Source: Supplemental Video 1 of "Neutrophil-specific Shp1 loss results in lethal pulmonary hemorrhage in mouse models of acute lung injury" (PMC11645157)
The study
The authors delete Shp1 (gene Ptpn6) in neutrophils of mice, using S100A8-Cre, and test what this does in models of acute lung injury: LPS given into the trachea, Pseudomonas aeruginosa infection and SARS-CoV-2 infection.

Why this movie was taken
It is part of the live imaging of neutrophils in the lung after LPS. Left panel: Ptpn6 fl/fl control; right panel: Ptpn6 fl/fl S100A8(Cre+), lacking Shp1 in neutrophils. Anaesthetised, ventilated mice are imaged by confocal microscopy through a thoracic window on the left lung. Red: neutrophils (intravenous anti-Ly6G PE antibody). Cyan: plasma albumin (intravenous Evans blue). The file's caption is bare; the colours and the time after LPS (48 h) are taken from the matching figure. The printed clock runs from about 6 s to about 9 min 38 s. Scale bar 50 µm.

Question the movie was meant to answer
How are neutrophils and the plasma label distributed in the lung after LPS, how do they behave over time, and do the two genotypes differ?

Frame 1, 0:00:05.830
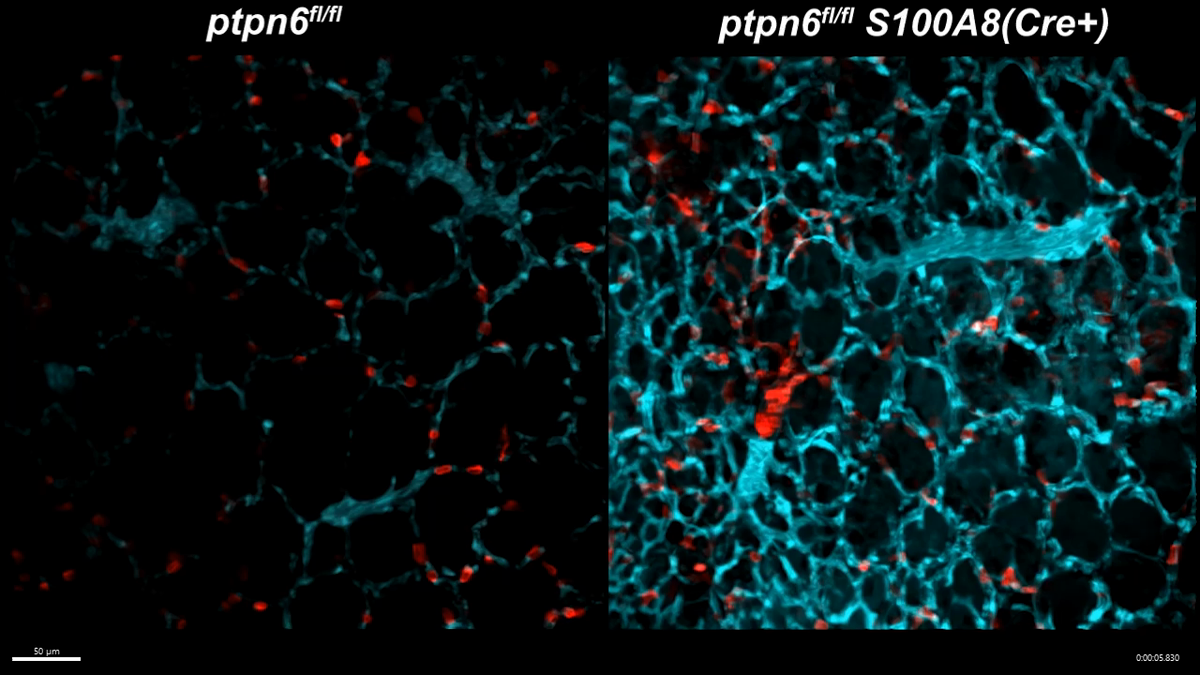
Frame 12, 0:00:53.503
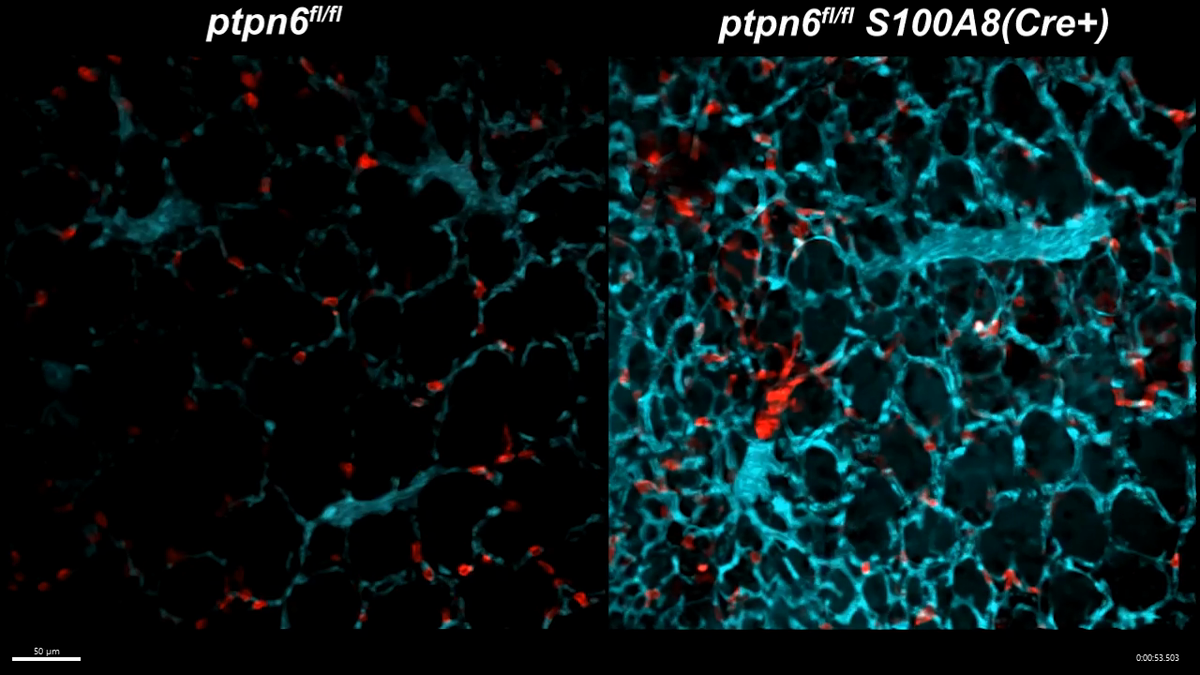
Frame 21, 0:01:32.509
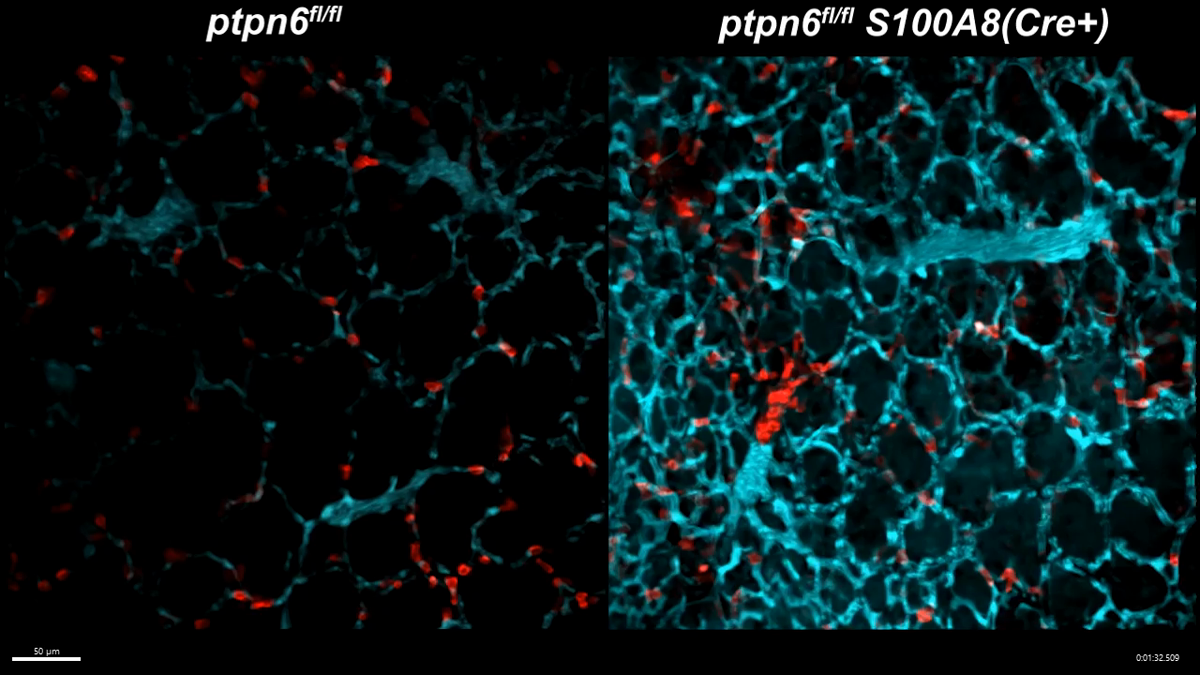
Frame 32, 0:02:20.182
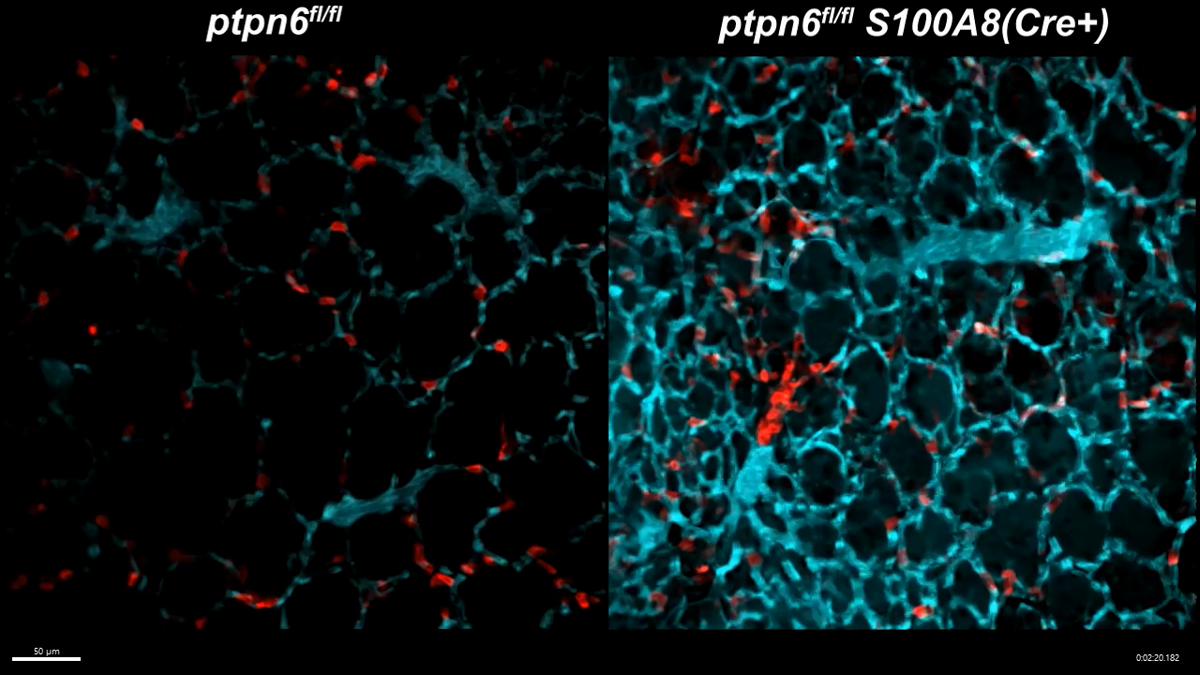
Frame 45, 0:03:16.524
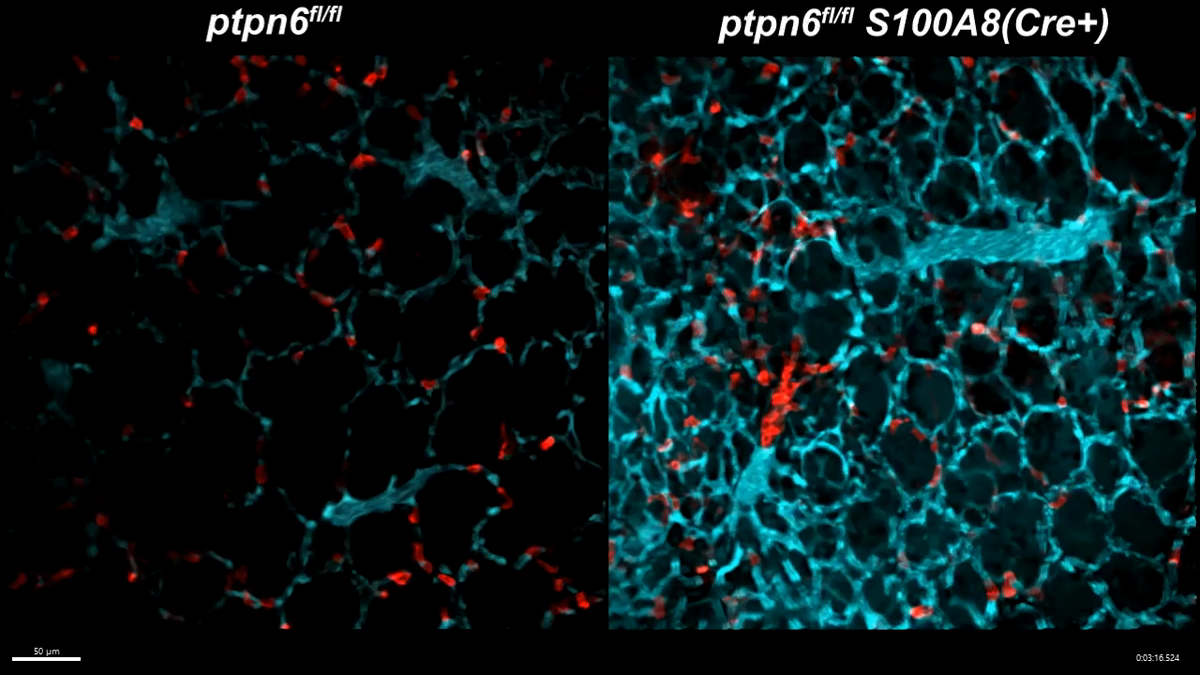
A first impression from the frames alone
A dense Ly6G-positive mass stays in one vessel segment for the whole movie with a sharp boundary against plasma. Seen: the mass fills what looks like the full visible width of the vessel, excludes most albumin signal and keeps its core from 0:06 to 9:55 while single neutrophils come and go nearby. Nothing of this size appears in the control field. Inference: it may be a neutrophil plug or neutrophil-rich thrombus held by adhesion or trapping, possibly promoted by loss of Shp1 restraint on Src/Syk-integrin signalling. The movie shows neither flow through it nor what it is made of, and this is one field.

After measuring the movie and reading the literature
A clump of neutrophils plugs a lung vessel
In the inflamed lung of a mouse whose neutrophils lack Shp1, a dense clump of neutrophils stays in one small vessel for the whole 10-minute movie; the paper itself points out this same clump and counts such clumps.

What cannot be tested comes first. This movie has no tracer for flow through the mass, no available z-stack, and no platelet, fibrin or DNA label. It can show that the mass is there and stays; it cannot show what holds it, or that losing Shp1 caused it.

In one Shp1-deficient field, 48 h after LPS, one short vessel segment is packed with Ly6G-labelled cells. It is the largest red object in 138 of 138 frames, 665-935 µm2 against a control maximum of 227 µm2 in one control field. It nearly excludes albumin label and meets a bright plasma-filled continuation. Its internal pattern persists (frame-to-frame correlation 0.97-0.99), so it is one body and not passing cells. At a stricter threshold it dominates less clearly (86% of frames), and a second object exceeds the control maximum in 16 frames.

The first reader's 'sharp boundary' holds only early. Its width grows from 3 to 10-16 µm, and the cyan edge moves 5-11 µm toward the plasma in 5 of 5 lines, while tissue nearby moves less than 1.6 µm in-plane. I would not call this loosening. Sharpness falls across the panel, neighbouring structure changes too, and one fixed cell dims. Focus drift is at least as likely.

The blood just beyond the mass is not still: its grain changes much faster than fixed septa, though more slowly than in the large vessel. Side branches could explain that, so flow through the mass stays untested.

The best reading is a retained neutrophil cluster in one small vessel. The paper says the same of the same object. Figure 2E is this field with an arrowhead on this mass; Figure 2F-G and Supplemental Figure 5 plot cluster size; the text says such clusters partially obstruct arterioles and cites this video. Clusters over about 8,000 µm3 appear in 2 of 3 Shp1-deficient mice and 0 of 3 controls, so the association rests on few mice. The Syk-adhesion cause is the authors' hypothesis; I found no cluster counts in Syk-rescued mice.

Related occluding neutrophil-platelet aggregates are known in smoke-exposed, influenza-infected lung. What remains undescribed is the slow change in the mass, one neutrophil crawling toward it (about 12 µm) and the moving plasma beside it: one vessel each, confounded by focus. The finding is sound, ordinary for this paper, and already published.

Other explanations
1. Neutrophils plus platelets, fibrin or NETs, i.e. a thrombus (about 35%; compatible with the main reading). For: retained shape; the paper finds more NETs. Against: PAD4 loss did not rescue injury, though PAD4-independent NETs persisted. Not testable here: no label.
2. Mass beside or above the lumen in z (about 8%). For: one displayed plane; the paper reports perivascular inflammation. Against: in line with the vessel, branches filled; clusters inside vessel profiles in fixed lung. Not testable without z.
3. Display or bleed-through artefact (under 3%). Against: opposite in the two channels, two thresholds, 138 of 138 frames.
4. Focus or z drift explains the late blurring and edge advance (about 60%; this concerns only those changes). For: panel-wide loss of sharpness and of structural similarity; dimming of a fixed cell; vessel width just beyond the mass falls from about 20 to 8-11 µm. Against: in-plane tissue shift under 1.6 µm; upper core stays bright; the edge moves the same way in 5 of 5 lines.
5. Ordinary LPS margination (about 5%). Against: 0 such objects in the control field; the paper's control clusters stay below about 5,000 µm3. One field each.

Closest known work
Nearest: PMC11645157 (source, opened): same object, same movie, same interpretation. Left undescribed there: slow change of the mass and the moving plasma grain, each n=1 and confounded.
PMC11645135 (JCI commentary, opened): restates clusters partly obstructing arterioles.
PMC10906226 (opened): neutrophil-platelet aggregates form in situ, grow and stop lung microvessel flow after smoke plus influenza; differs by platelet content and trigger, no Shp1.
PMC8089477 (opened): neutrophil clusters in lung microvessels after E. coli; different trigger, no Shp1.
PMC4221155, PMC8632260: not opened, search results only.

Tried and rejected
- Global bleaching for the fading lower core: upper core (231 to 245) and other cells (131 to 126) hold, though one fixed cell dims.
- In-plane drift for the edge advance: at most 1.6 µm nearby. Focus drift NOT rejected.
- Static plasma beside the mass: rejected, grain changes faster than septa. Late flow arrest not claimed.
- My earlier plasma width change of 32 to 17 µm: withdrawn. Windows give 31, 31, 30, 31, 30, 18, 29 µm there, so 17 was one outlying period; narrowing remains only just beyond the mass.
- My earlier neutrophil path to frame 133: shortened to frame 115, since later maxima may merge with the front.
- My earlier reading that the largest clusters come from one mouse: wrong; 2 of 3.
- Whole-mass phase correlation gives only 2-3 px shift, smaller than the edge motion and partly against creep.
- One script failed on indexing and was rerun.
- A search for creeping neutrophil plugs found no match.

